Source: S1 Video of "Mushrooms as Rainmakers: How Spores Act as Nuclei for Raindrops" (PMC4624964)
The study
The authors collect fresh fruit bodies of basidiomycete fungi in Ohio woodland, let spores fall onto metal stubs, and use an environmental scanning electron microscope (ESEM) to study how the dispersed spores respond to changes in relative humidity. They compare spores that are actively discharged from gilled and poroid mushrooms with spores of a puffball and an earth-star, which are puffed out passively.

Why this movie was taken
It is part of the basic description of actively discharged spores. It shows a basidiospore of the gilled mushroom Russula aeruginea, already shed, untreated and uncoated, on a cooled stage at about 3 °C. Relative humidity is set through the water vapor pressure; the caption gives 102%. Single panel, greyscale electron image, with no stain or fluorescent marker. The black side bars are only the video border. The frames shown carry no clock or scale bar, and the frame interval is not stated. The file has 54 frames but only about 6 distinct images.

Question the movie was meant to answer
Does the surface of a shed spore change at this humidity, and if so, where and how?

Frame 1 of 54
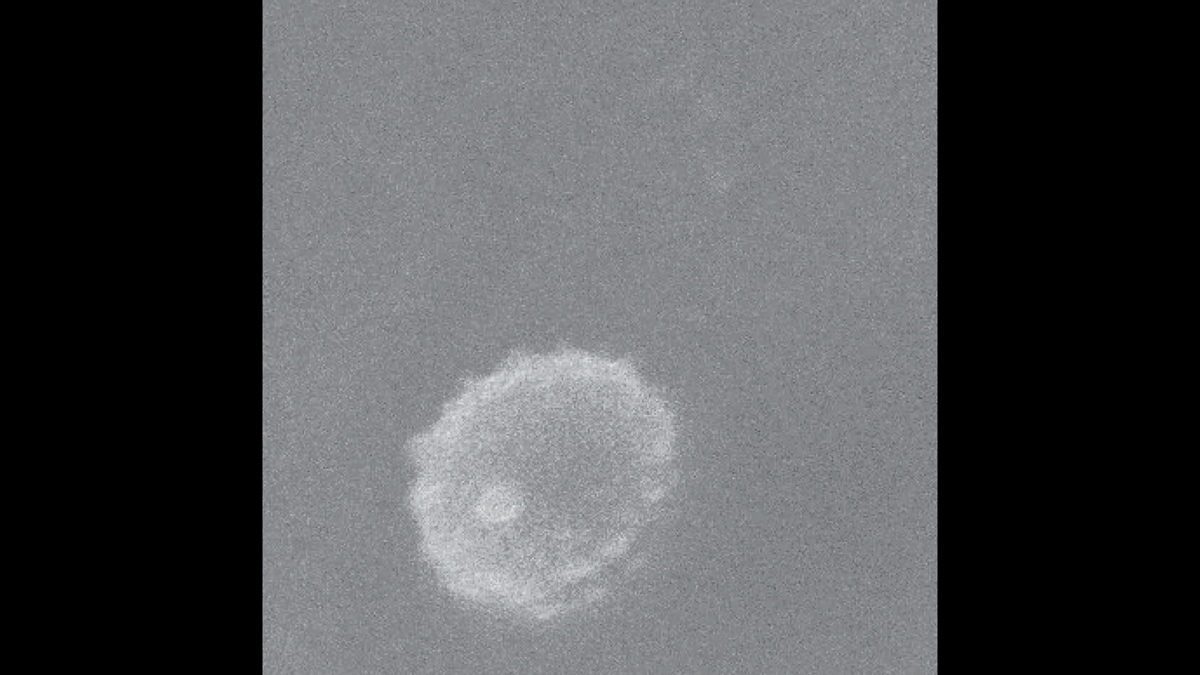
A shed basidiospore of *Russula aeruginea*, a single dispersal cell inside a tough wall, lies on the cooled metal stub. Its outer wall carries the blunt warts typical of the genus, which show as bumps along the margin. The pale round knob on the exposed face is probably the hilar appendix, the short peg that joined the spore to its sterigma, seen nearly end-on; a large wart or a small drop already present could look similar.

From other work, discharge depends on water condensing at two sites. Buller's drop grows near the hilar appendix, where secreted mannitol and hexoses lower the local vapour pressure, while a film collects on the adjacent spore face. When the two fuse, surface tension moves the water's mass abruptly and launches the spore. This spore has already been launched, so the experiment asks whether any sugar or wettable wall left behind can still gather water from air at 102% humidity.

For now the spore looks plump rather than collapsed, and no distinct, smooth-edged drop bulges from its outline. The smoother, duller central face might be a wart-poor patch of wall or a thin water film; one image cannot separate these, so this is the baseline for judging later change.

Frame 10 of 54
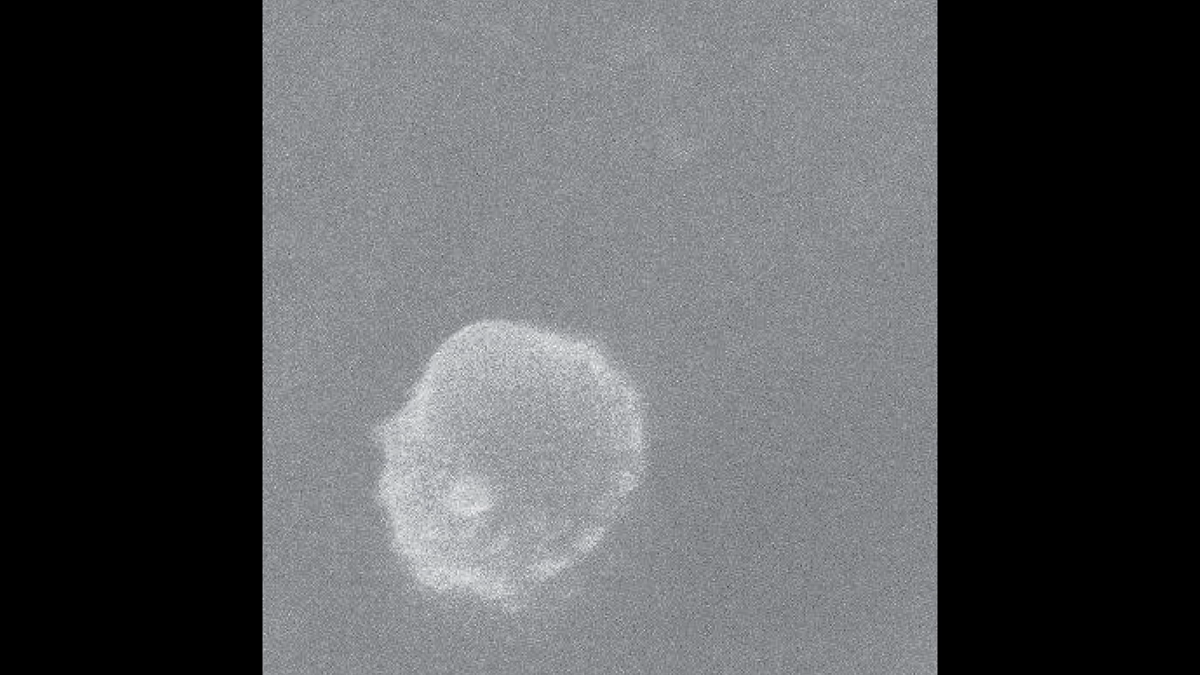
The spore is now gathering water from the humid air at one site on its wall. A smooth dome has swollen out along one side, between the pointed projection on the margin and the warts across the top, and it buries the warts that roughened that stretch in frame 1. A rounded, wart-free outline fits a liquid held by surface tension. Swelling of the whole cell would have pushed the margin out all round, yet the opposite side keeps its warts and shape. Rolling is unlikely, since the knob and pointed projection hold their relative positions.

No comparable drop appears on the surrounding stub, so the spore wall probably favours condensation. Leftover solutes are a likely reason, since washings from discharged spores of other mushrooms contain mannitol and glycerol (PMC2612744), which lower the local vapour pressure; simple wetting of the wall could contribute. The knob has kept its size while water gathered nearby, so it is probably solid wall and not a small drop. At nearly a fifth of the spore's width it is much broader than the warts, and a dry knob does not count against its being the hilar appendix, because before launch a separate film also forms on the wall beside that peg. The pointed projection looks more like one of the marginal warts.

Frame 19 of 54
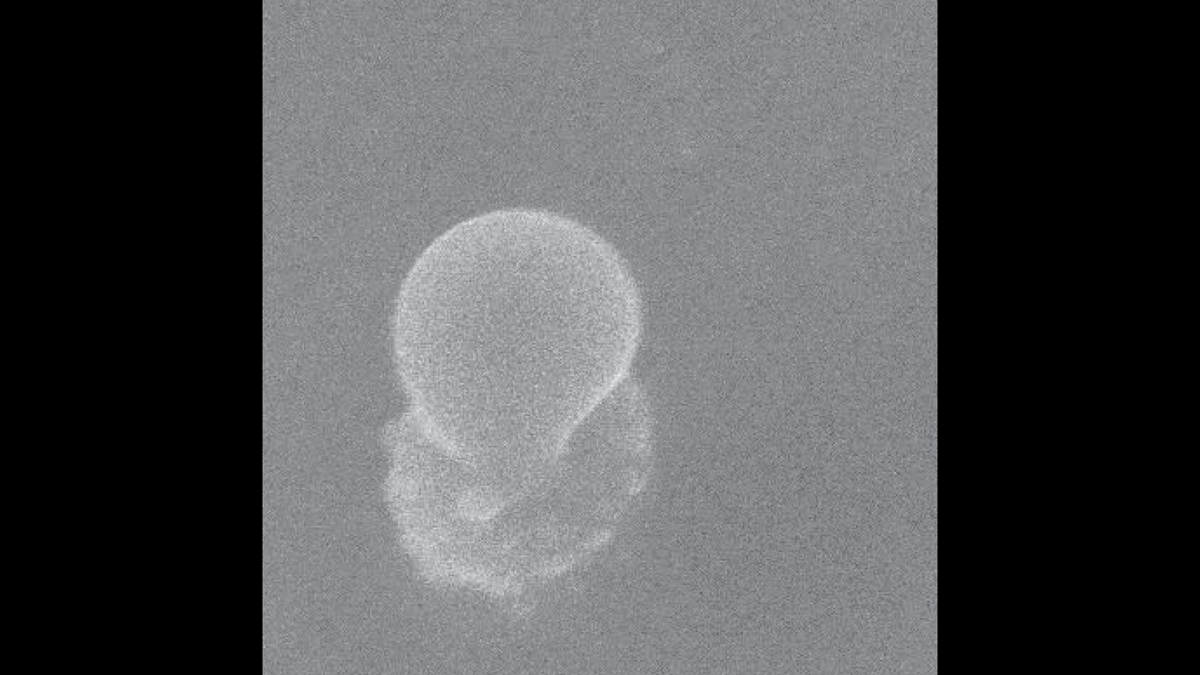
The spore keeps condensing water from the air, and the dome has grown into a nearly spherical drop almost as wide as the spore itself. This water must come mostly from the vapour, because the warty far side of the cell keeps its size and shape. At 102% humidity even pure water gains mass, so leftover sugars may matter more for starting the drop than for sustaining it.

The drop narrows at its base instead of spreading, and warts on both flanks stay exposed. The ornamented wall therefore resists wetting, while a limited patch holds the water. The drop's tapered foot runs across the spore face and its edge meets the knob, which supports the knob as the hilar appendix. In *Russula*, a plage, a smoother or differently ornamented patch, lies just above that peg, so water is probably anchored there, as Buller's drop and its film form nearby before launch. The surrounding stub still shows no comparable drop.

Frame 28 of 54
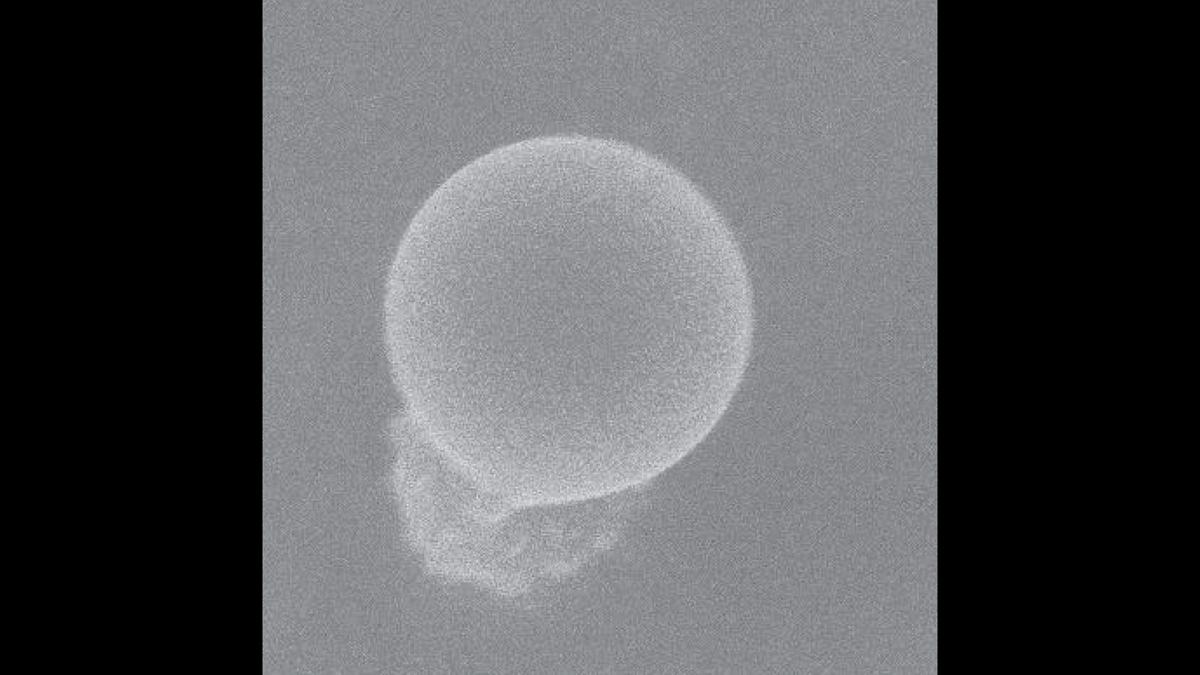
The spore now carries more water than its own bulk. The drop is about one and a half times as wide as at frame 19, or roughly three times the volume if near-spherical. Condensation from the supersaturated vapour probably supplied this, since no neighbouring drop was seen merging with it and the exposed far wall has not visibly shrunk. Any sugar dissolved in the drop is correspondingly diluted, so the 102% humidity itself should increasingly drive growth.

The drop still does not flood the warty wall. Its surface has bulged mainly outward and toward one flank, while its lower edge draws to a small corner at the knob. That corner suggests water is pinned there, supporting the knob as the hilar appendix. The narrow foot is no longer visible, either because the drop overhangs it or because the wetted patch has widened; this view cannot separate these. The stub remains without a comparable drop, so the spore is still the favoured site for condensation.

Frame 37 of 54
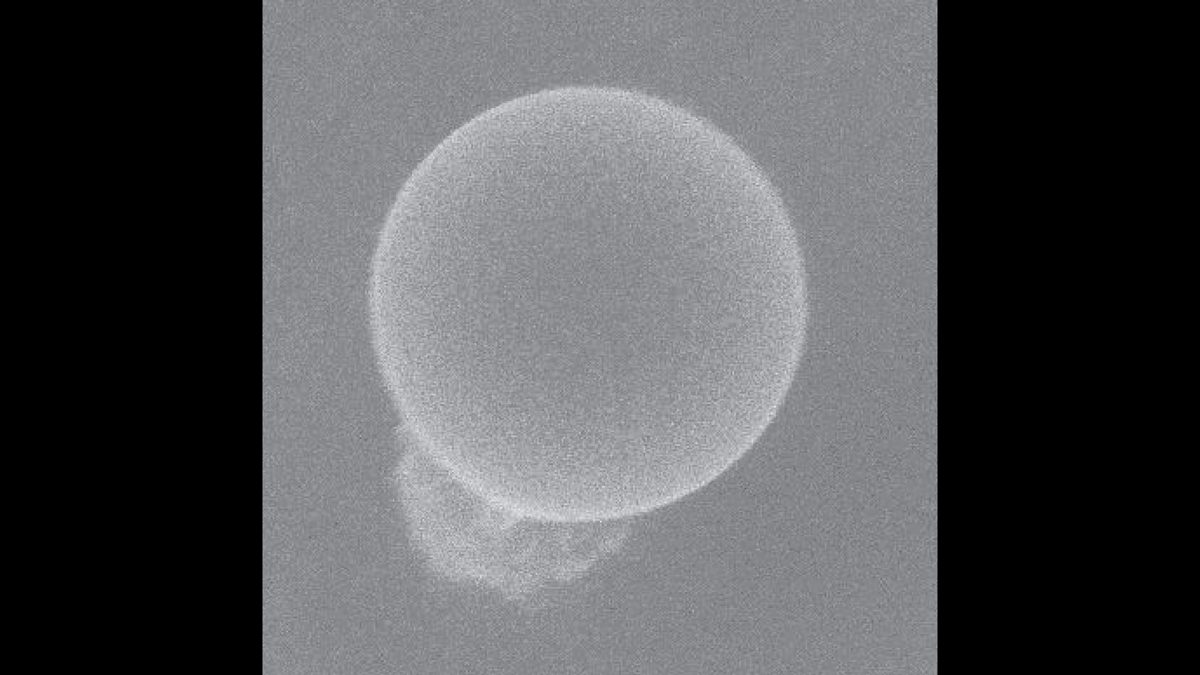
The spore is still loading water from the vapour, and the drop, now almost twice the width of the spore's exposed part, has widened by about a fifth. If near-spherical, it gained roughly two-thirds in volume. That is a smaller proportional gain than before, but a similar amount of water per image if the images are evenly spaced. Water added per unit of surface may therefore be falling, perhaps because diluted sugar draws less vapour, or because vapour supply or removal of condensation heat limits growth.

The drop has expanded mainly away from the spore, while the far wall stays exposed and the warty surface still resists spreading. The drop's lower edge now reaches the knob, where a distinct nub still breaks the rounded rim, standing out a little over half as far as the corner at frame 28. Water is therefore probably still pinned at or near the knob, which keeps it the best candidate for the hilar appendix, although overhang hides the contact line and the nub could be a tip of water. The far wall shows no clear shrinkage, as expected if the water comes from the air, though the warts look blurrier, so small changes could be missed.

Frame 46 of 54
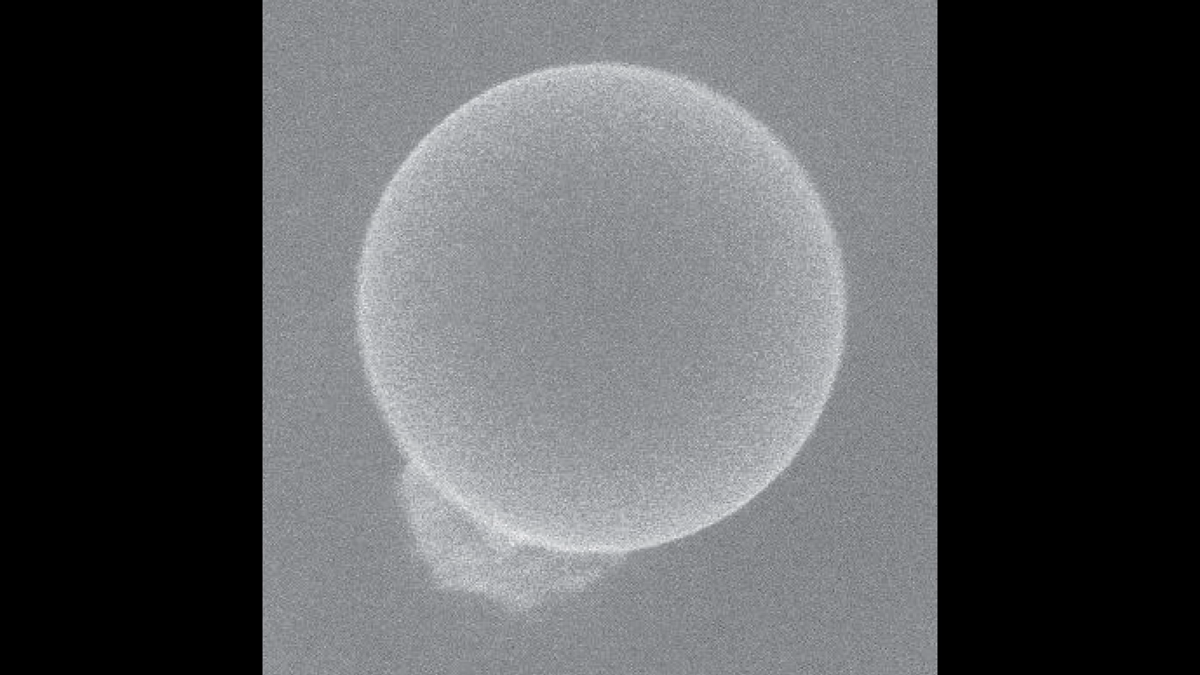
The spore continues to take up water from the vapour. Its drop has widened by about an eighth, or roughly 40% in volume if near-spherical. If the images are evenly spaced, this is about the same amount of water as in the last step, gathered over a larger surface, so uptake per unit of surface has fallen again. Vapour arriving by free diffusion should deliver more as the drop widens, so equal steps hint at a bottleneck that does not grow with the drop, such as loss of condensation heat through the narrow base. Fading pull from sugar, now very dilute, or unequal gaps between images could produce the same pattern.

The drop has grown in all directions, most strongly away from the spore, and its edge now hides more of the spore face. This could be overhang or an advancing contact line. A small nub still breaks the rim near the knob, so water may remain pinned there, though that is less secure than at frame 37. The exposed far margin remains dry-looking and irregular, so water has not wrapped the whole wall and the cell shows no clear shrinkage. The surrounding stub still carries no comparable drop.

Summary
A shed *Russula* basidiospore takes up water from humid air at one restricted region of its wall. From other work, secreted mannitol and hexoses lower vapour pressure near the hilar appendix and grow Buller's drop before launch, and hygroscopic mannitol and glycerol can be washed from discharged spores (PMC2612744). Leftover solutes probably start condensation here, after which 102% humidity can sustain it.

At frame 1 the warty spore had no distinct drop. By frame 10 a smooth dome buried the warts along one side, and by frame 19 it was a nearly spherical drop almost spore-wide. The drop exceeded the spore's bulk by frame 28, kept growing at frame 37, and at frame 46 was nearly twice the spore's original width, about six times its volume if both are near-spherical. The exposed opposite wall stayed warty and unflooded throughout, without clear swelling or shrinkage, so the water came mostly from vapour. No drop was seen to fall, evaporate or launch the spore. Real times are unknown.

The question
Yes: the surface of this shed spore changes, because water condenses on it as one growing drop. Frames 1 and 10 show the onset, and frames 19 to 46 the growth. The movie answers whether it changes, and how in outline, clearly for this spore; it answers where only partly. Water starts on one side of the wall. Its foot meets the knob at frame 19, and a nub near the knob breaks the drop's rim from frame 28 to 46, so the plage beside the hilar appendix is the likely anchor. The same study's movie of *R. pulchra* supports this reading: its spores carry a similar blunt round peg, and water beads on the wall beside it while the peg is still visible. The knob's identity remains unproven, and the drop later hides its own base and any contact with the stub. Sugar's role is not tested, and this spore at one humidity gives no threshold. In the *R. pulchra* movie no such drops show at 747.9 Pa but several do at 773.3 Pa, about 99% and 102% humidity if that stage was also at 3 °C.

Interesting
First, the drop stays beaded and leaves the far warts exposed through frame 46. The ornamented wall may repel water while a smoother patch anchors it. I am fairly confident of the contrast, less of the cause. Side-view ESEM, or wart-poor species, would test it.

Second, drop volume rose by nearly equal amounts, within a few percent, between successive images from frame 19 to 46, although the drop's width roughly doubled. Free diffusion of vapour should have given larger steps as it widened. Heat leaving through a base of fixed size, or a fading pull from diluted sugar, could hold the steps level. Confidence is low, since image spacing is unknown and could be uneven. Timed images of washed spores, sugar-coated beads and plain beads would separate these.

Third, the exposed spore body shows no clear size change beside a much larger water store. The wall may admit water slowly, or the cell may already be turgid. Confidence is low, because the drop hides much of the spore and the margin blurs. Drying the drop off and remeasuring the spore, or tracing labelled water, would test this.

